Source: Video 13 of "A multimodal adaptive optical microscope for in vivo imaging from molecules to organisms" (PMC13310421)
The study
The authors built MOSAIC, one microscope that switches between several imaging modes. Its adaptive optics measure and correct the blur that a thick sample adds to the image. They try it on cultured cells, zebrafish, flies, worms, organoids, expanded tissue and mice.

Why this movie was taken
It is the human brain organoid test of adaptive optical lattice light-sheet microscopy, as the title card says. Organoids were grown from human WTC-11 induced pluripotent stem cells. Cells expressing cytoplasmic GFP were mixed with unlabelled cells at 1:5, so only some cells should glow. Organoids were imaged alive on day 27. The last frame shows an orange-magenta structure against blue; the text available does not say what the two colours mean or name the structures. That frame has a 5 µm scale bar and a clock reading 0:23:03, probably h:min:s. The time between frames is not given, and other views or panels may appear in between.

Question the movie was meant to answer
What do labelled cells inside a living brain organoid look like at subcellular scale, and what, if anything, changes over time?

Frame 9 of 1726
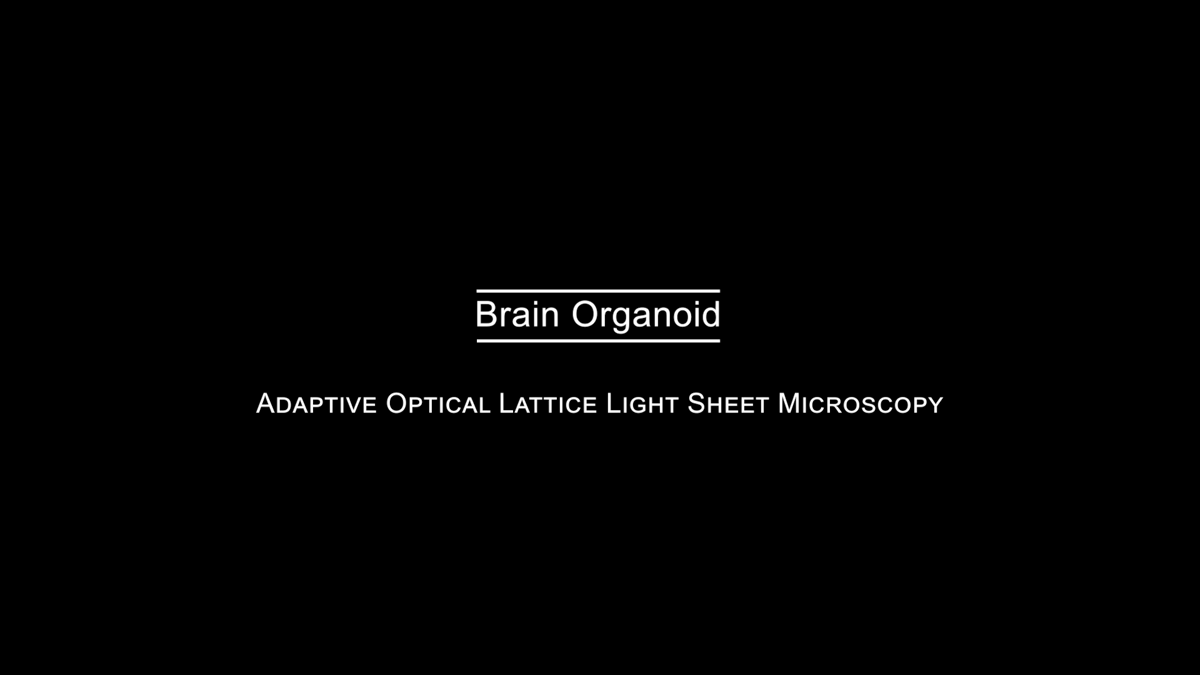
A day-27 human brain organoid is a self-organising ball of neural tissue, grown here from WTC-11 pluripotent stem cells. In other cerebral organoids of about this age, most cells are neural progenitors arranged as rosettes: elongated radial-glia-like cells whose apical ends, joined by adherens junctions, face a small lumen, while their basal processes reach outward. Their nuclei shuttle along this axis with the cell cycle and divide at the lumen, and the first young neurons leave toward the periphery, extending neurites tipped by actin-driven growth cones. Whether this organoid contains those cell types has yet to be seen.

Such tissue packs cells so tightly that uniform labelling would merge neighbours. Mixing GFP-expressing cells with unlabelled ones at 1:5 should let single cells stand out; because the GFP is cytoplasmic, it fills the cell body and fine processes and reports cell shape rather than any one organelle or identity. Adaptive correction matters because the tissue itself blurs thin processes. The experiment can therefore ask whether protrusions extend, retract or bend, and whether cell bodies move or divide, over minutes.

The movie is still on its title card, so no cell is visible and the organoid's starting state remains unknown.

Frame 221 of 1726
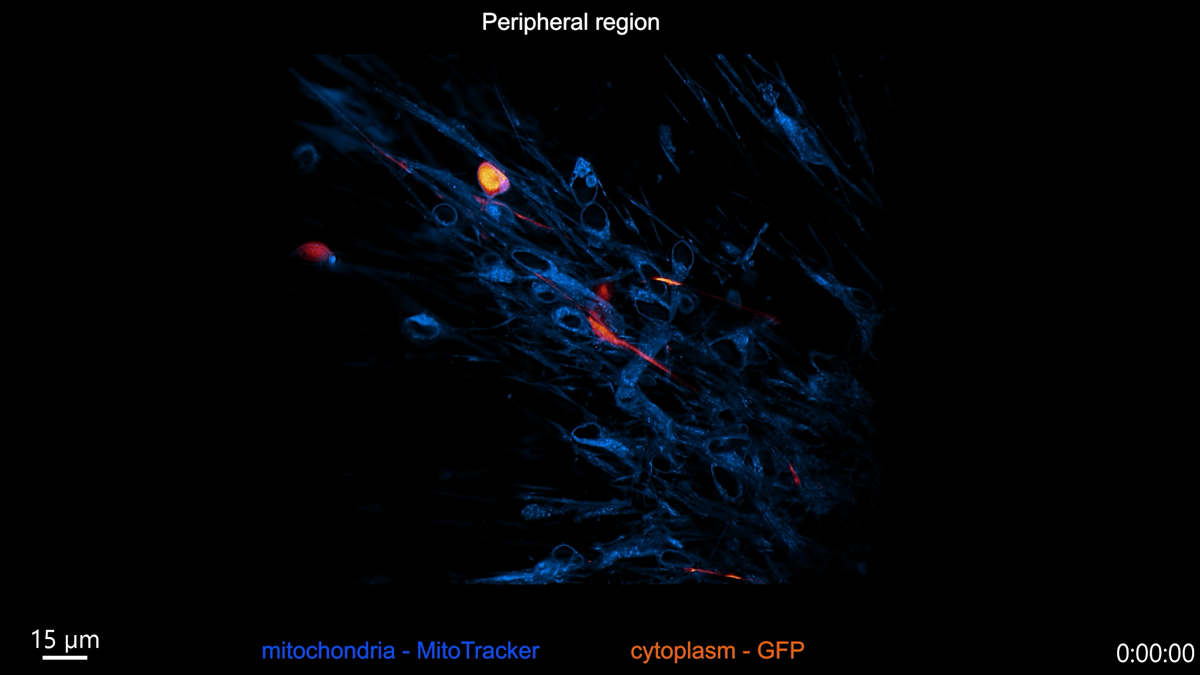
The organoid's periphery is a loose, aligned outgrowth rather than the tightly packed rosette tissue my first note anticipated. Cell bodies sit among roughly parallel processes, with open space between them, as if cells and fibres guide one another along shared tracks. Many could be young neurons, radial-glia-like cells or migrating cells; neither marker tells these apart.

MitoTracker, present in nearly every cell, reports mitochondria crowding the cytoplasm around dark, oval nuclei and extending into processes, where they could supply ATP and buffer calcium locally. The smooth rims around nuclei suggest some dye also marks the nuclear envelope or other membranes. GFP, in only a few cells, fills compact bodies about 10 µm across and a tapering process tens of micrometres long; its strong signal deep inside the bodies fits free GFP also entering nuclei.

The clock stays at 0:00:00 while different cells come into view, so this is most likely a scan through depth, and no cell has been shown to move or grow.

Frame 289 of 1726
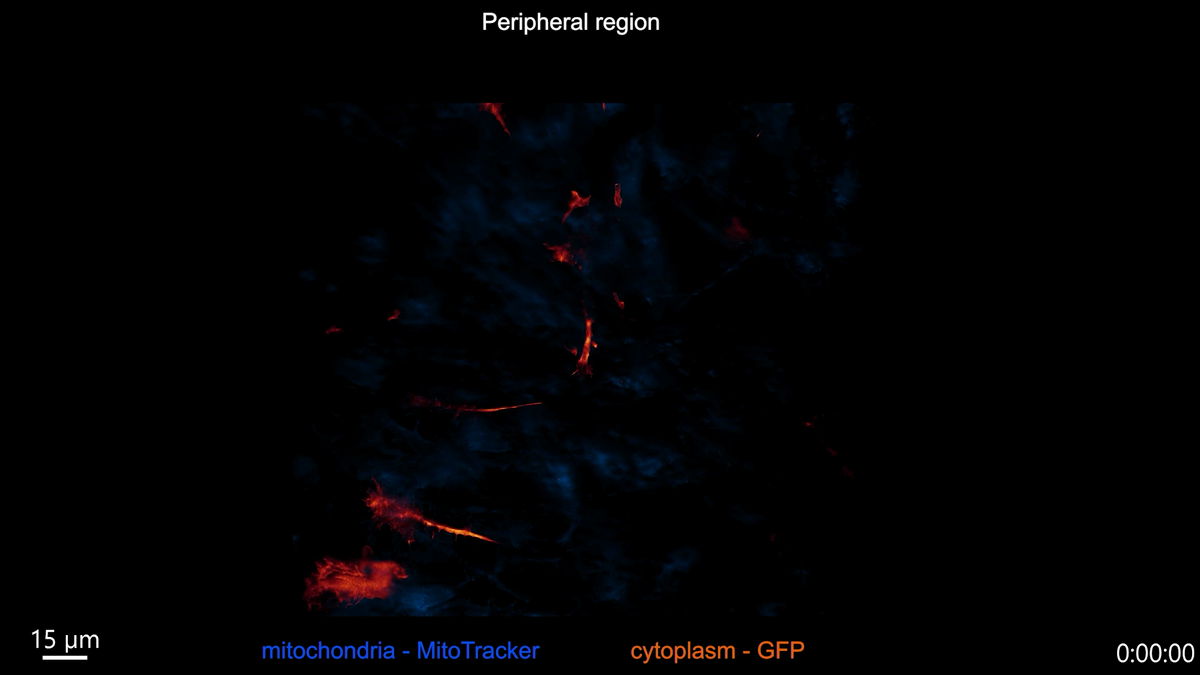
The clock still reads 0:00:00, so these are different layers of one living tissue, not cells changing. The alignment I described holds only for some planes: in the middle layers the cells pack closer, and their processes cross at many angles, as if several fibre tracts or migration routes meet there.

The last plane is probably a boundary, either the organoid surface or where cells meet a substrate. One GFP cell that is compact a few planes earlier ends as a flat, streaked footprint, and nearby processes flare into frayed ends with fine spikes. Such shapes fit actin-driven spreading, as in growth cones, lamellipodia or glial endfeet, though GFP shows only cytoplasm and cannot distinguish them.

MitoTracker falls to a haze while GFP stays sharp, which argues against simple defocus. Mitochondria probably stay in the thicker cell bodies and shafts, largely excluded from these thin edges, although weaker dye signal here could contribute.

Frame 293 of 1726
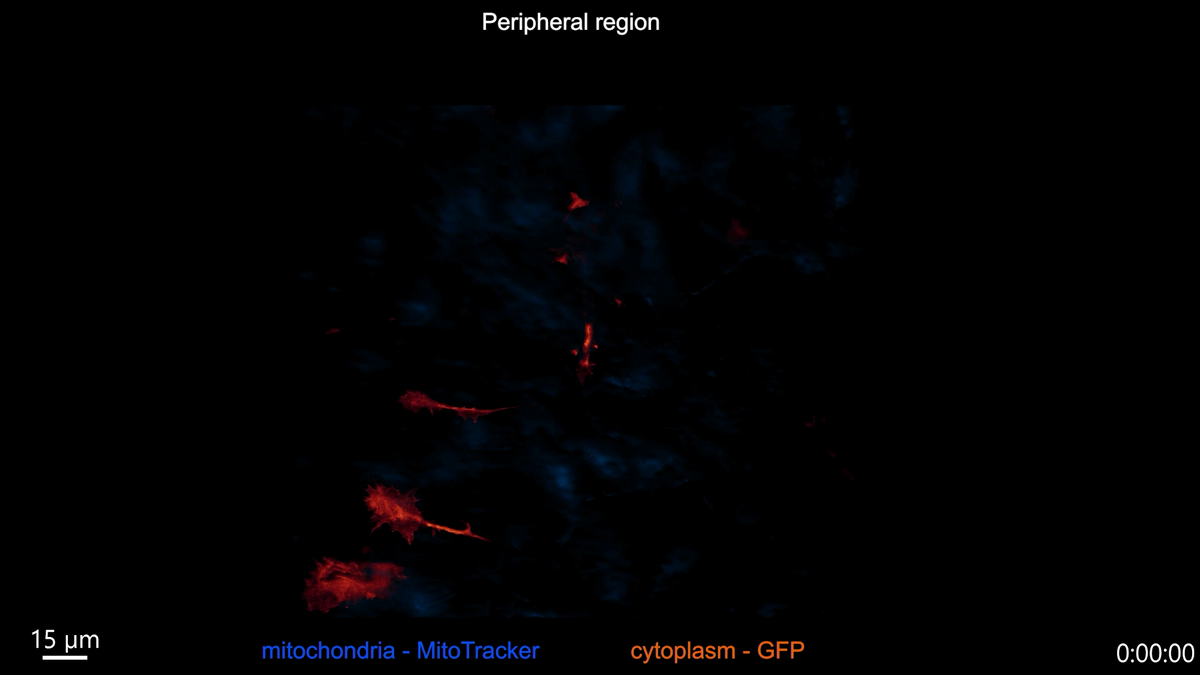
The clock still reads 0:00:00, so the scan has stepped a little further into the boundary and no cell has been shown to grow. The new layer clarifies the frayed endings. The long process beside the flat footprint opens into a palm about 18 µm wide, edged with short spikes, while the far part of its shaft drops out of the plane. Its neighbour likewise ends in a smaller paddle, with a ruffled patch partway along its shaft. These processes therefore seem to slope down from the tissue and flatten where they meet a surface.

A palm with spikes on a thin shaft strengthens the growth-cone reading: branched actin would spread the sheet, bundled actin would push out the filopodia, and adhesions would hold both to the substrate. Glial endfeet or the leading edges of migrating cells remain possible. Both palms lie at the same end of their shafts, perhaps following a shared cue, but only movement over time could show which way they advance.

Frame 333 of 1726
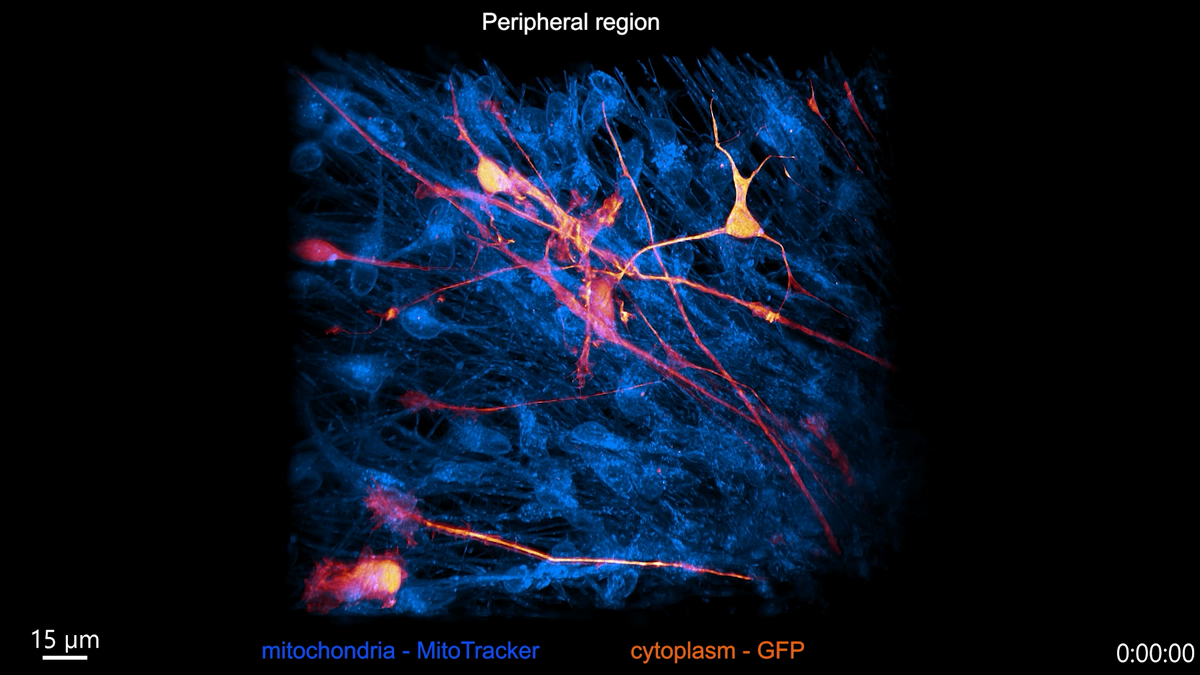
The scan has left the tissue, with GFP and MitoTracker both dying away past the flattened endings, which supports the boundary I inferred. All layers now appear together, still at 0:00:00, so no growth is shown, but whole cell shapes emerge. One GFP cell has a body about 12 µm wide, a tapering trunk that forks, and thinner processes from its base. That polarised shape suggests a young neuron, perhaps with early dendrites, though shape alone cannot prove identity.

The larger palm caps a thin shaft over 100 µm long with no obvious GFP cell body along it. This favours an axon with a growth cone over a short migratory leading edge, though a glial fibre remains possible. Such lengths need microtubules for support and transport. Other processes converge and cross near the middle, perhaps touching or fasciculating, but overlapping depths could mimic contact. Flared endings also occur elsewhere and point other ways, weakening my idea of one shared cue.

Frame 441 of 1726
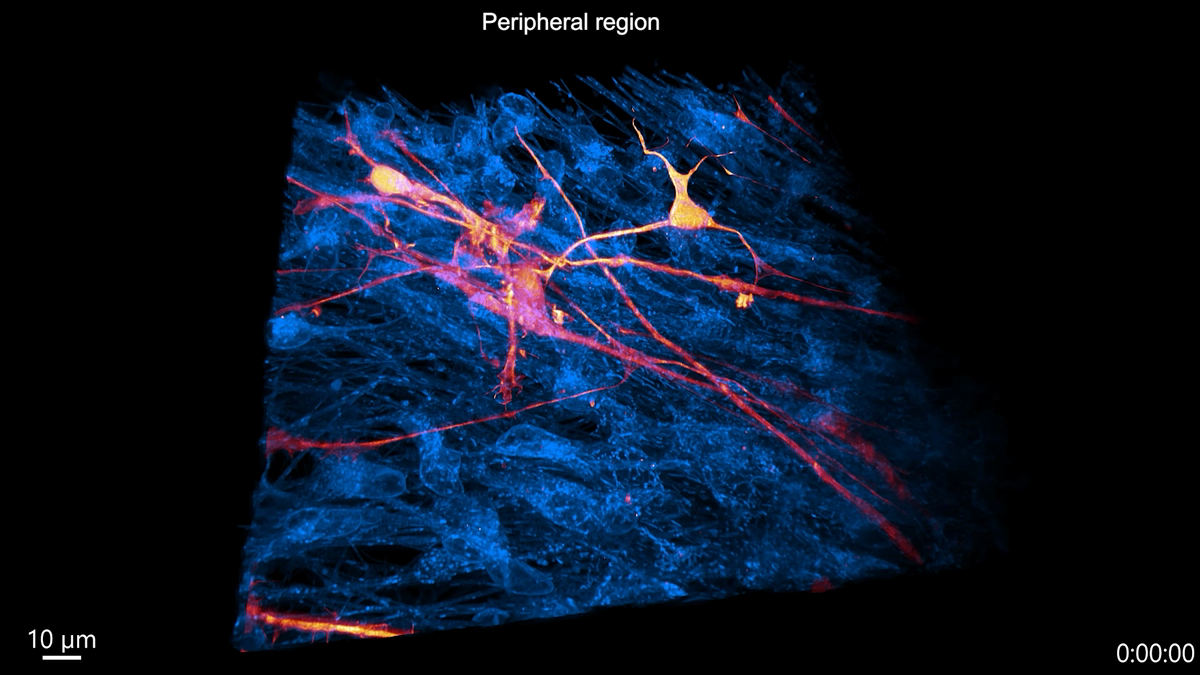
The organoid's cells are held at one instant: the clock stays at 0:00:00 while the view tilts and then closes in. The flattened GFP cell and the big palm are cut out of view by the edge of the volume, not retracted, so growth is still untested.

Tilting does help separate depths that were overlaid before. A bright GFP clump that seemed to be a swelling on a long process near the forked cell now sits beside it, so it is probably a separate fragment, perhaps debris or part of another cell. The forked cell's base process still runs into the central knot of fibres, but contact there remains unproven. A shorter GFP process leaving the knot ends in a small spiked tip, consistent with actin-rich protrusions.

MitoTracker shows unlabelled cells nearby with broad, flattened bodies about 20 µm long and scattered mitochondrial spots. They look unlike the compact GFP bodies and might be progenitors or glia-like cells supporting the fibres, although neither marker identifies them.

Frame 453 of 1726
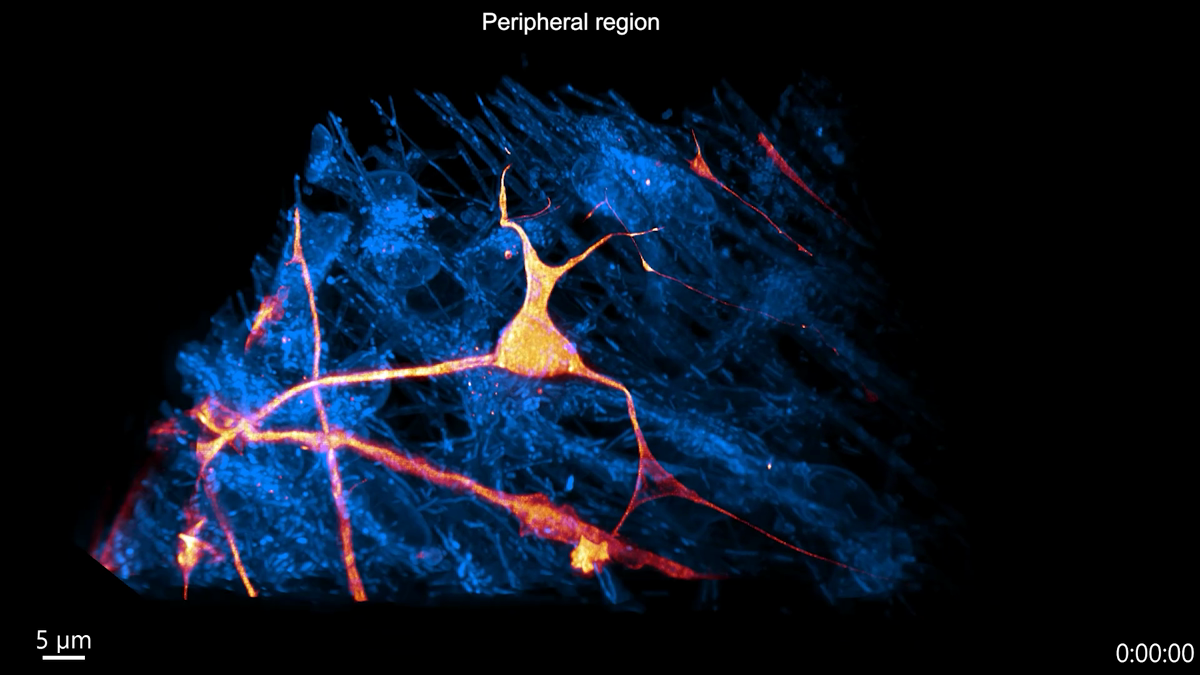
The forked cell has built a neuron-like arbor, still held at one instant: the clock reads 0:00:00 while the view closes in and crops away the central knot, so nothing has retracted. GFP fills a body about 10 µm wide, its forked trunk, and two thinner processes from opposite sides of the base. One of these opens into a webbed triangle about 6 µm across, then splits into finer branches. In other neurons, actin-rich sheets form at new branch points before microtubules invade and stabilise a branch, so this may be a young branch point, though GFP shows only cytoplasm.

The opposite process meets another GFP fibre at a small node that stays joined as the view changes, making contact or shared branching more likely, but not a synapse. The bright clump again abuts the long process, so I was too quick to call it separate.

In unlabelled cells, MitoTracker now resolves short rods and dots around dark nuclei, consistent with individual mitochondria distributed through the cytoplasm.

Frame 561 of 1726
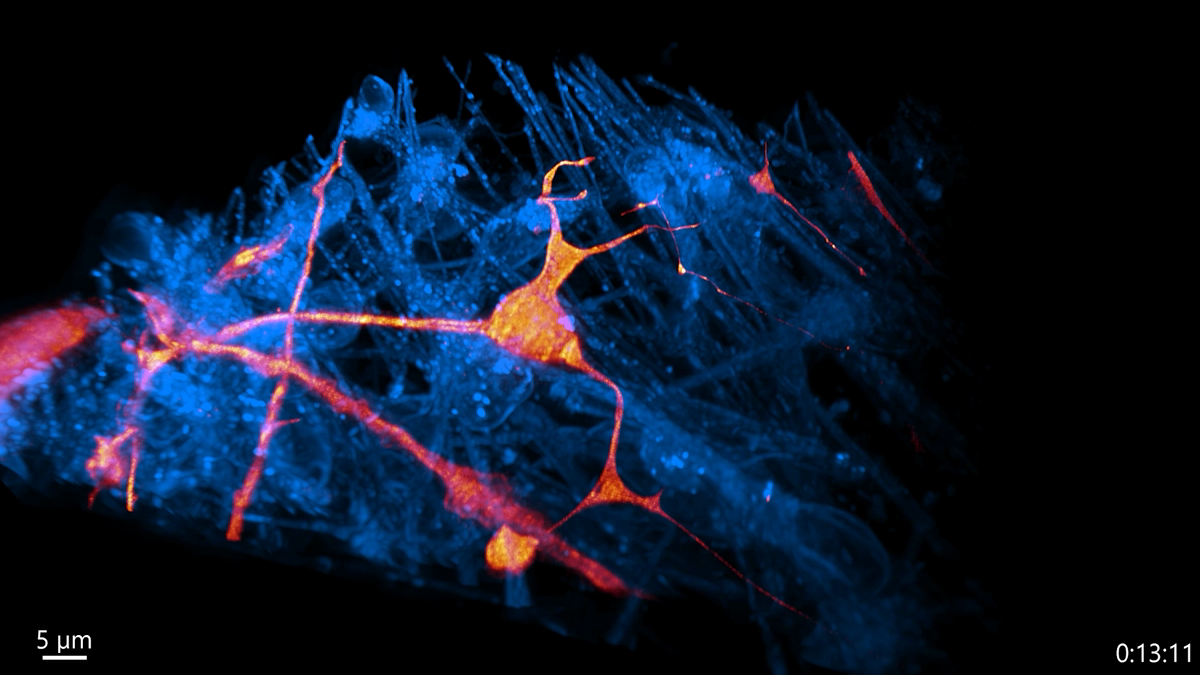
The organoid's cells are now shown over real time, with the clock reaching 0:13:11, and the forked cell keeps its overall form while remodelling locally. A fine spike grows from the edge of its webbed triangle at about four minutes. The web stays open for about six minutes, then closes by nine into a smaller, brighter wedge that keeps its thin branches, and by twelve the spike's base has been drawn out into a pointed corner. The sheet probably contracted through actomyosin, thickening the GFP-filled cytoplasm; the wedge brightens while the cell body dims, so bleaching or tilt alone cannot explain it. That fits a branch point still being shaped. Nearby, the bright clump changes from jagged to a smoother lobe about 5 µm wide, as if a piece of living cell is rounding up, which makes inert debris less likely.

A fibre crossing the field carries a fine side spike 3–4 µm long from the first moment to the last. Such persistence is unusual for an exploratory filopodium, so it may be stabilised, perhaps by contact with an unlabelled neighbour. The large GFP cell enters as the view shifts; it has not grown in.

MitoTracker shows some round spots and balloon-like outlines in unlabelled cells, but mitochondria here are about as elongated at the end as at the start, so rotation may simply be exposing them.

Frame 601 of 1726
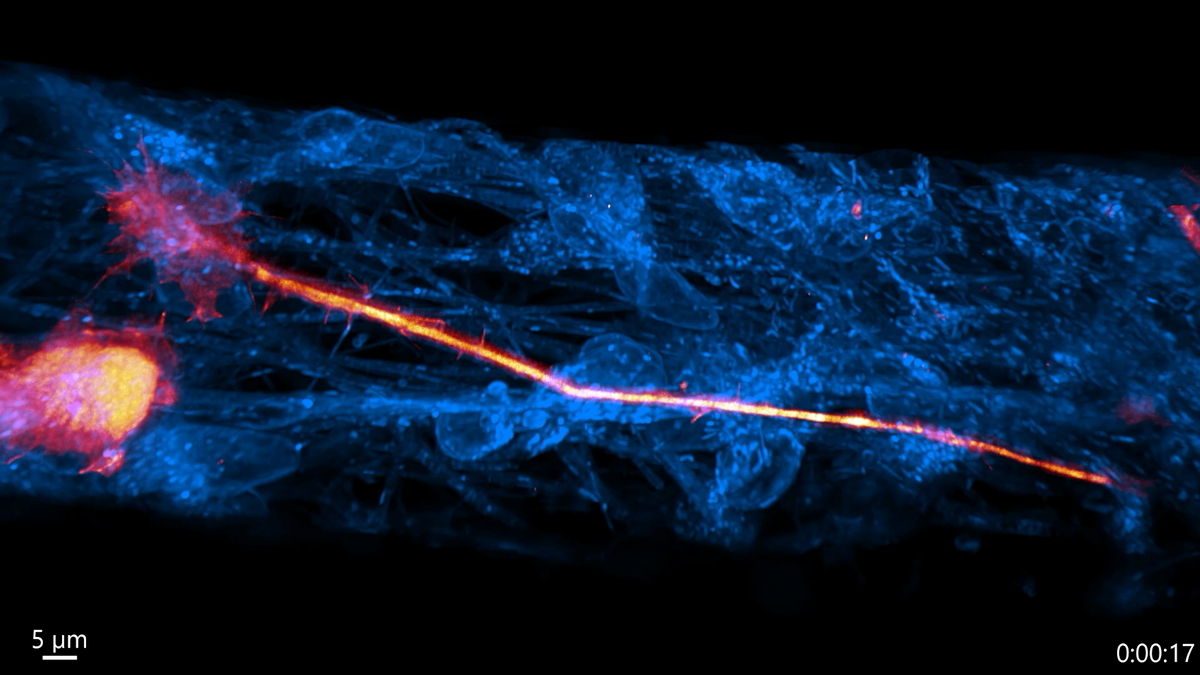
The system has been rewound to its start, so nothing regressed, and the view returns to the large palm and the flattened GFP cell. At 0:00:17 too little time has passed to show growth. The palm, about 20 µm across, bristles with filopodia and short webbed lobes, while shorter spikes line its shaft. Actin probably drives both, letting the shaft probe its surroundings or begin side branches, which favours an axon over a smooth glial fibre without proving it.

The shaft runs nearly straight on either side of one sharp bend beside a rounded, unlabelled cell. Tension pulling it taut around an adhesion or obstacle would produce that shape. MitoTracker outlines a rounded body overlapping the palm, so the growth cone may be crawling over another cell, not only the substrate I inferred.

The neighbouring GFP cell has a bright, thick dome surrounded by a thin, spiky skirt, consistent with a cell body spreading by actin-driven protrusion.

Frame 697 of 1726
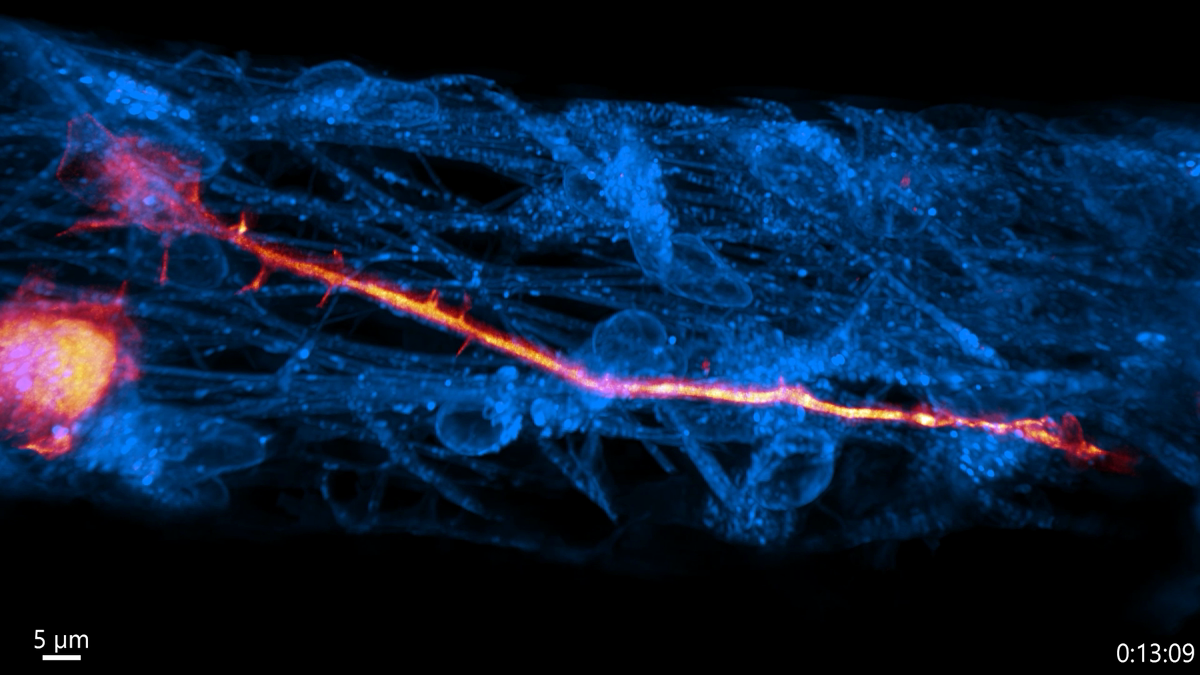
Over 13 minutes the growth cone remodels without clearly advancing, while its shaft loses its taut line. Filopodia crowd the palm at first, but later it has fewer spikes and a smoother, thin-edged lobe at the front, as if branched actin had replaced bundles there. The neck gathers short, bright spurs. A long spike on the shaft seen near two minutes is down to a stub by about five, which fits filopodial turnover, although another spike nearer the bend lasts throughout.

Beyond the bend, a side loop rises by about four minutes and flattens by eleven, and a kink then forms nearer the bend. The far end, smooth at first, gathers spikes and small loops from about two minutes. Falling tension or partial retraction could cause this slack, though tilt makes length changes unsafe to judge.

In unlabelled cells, MitoTracker-marked mitochondria become somewhat shorter and rounder: those at least twice as long as wide fall from roughly 38% to 28%, so many rods remain. Partial fragmentation or swelling is likely, possibly from imaging stress, which might also contribute to the shaft's slackening; rotation could account for part of the shift.

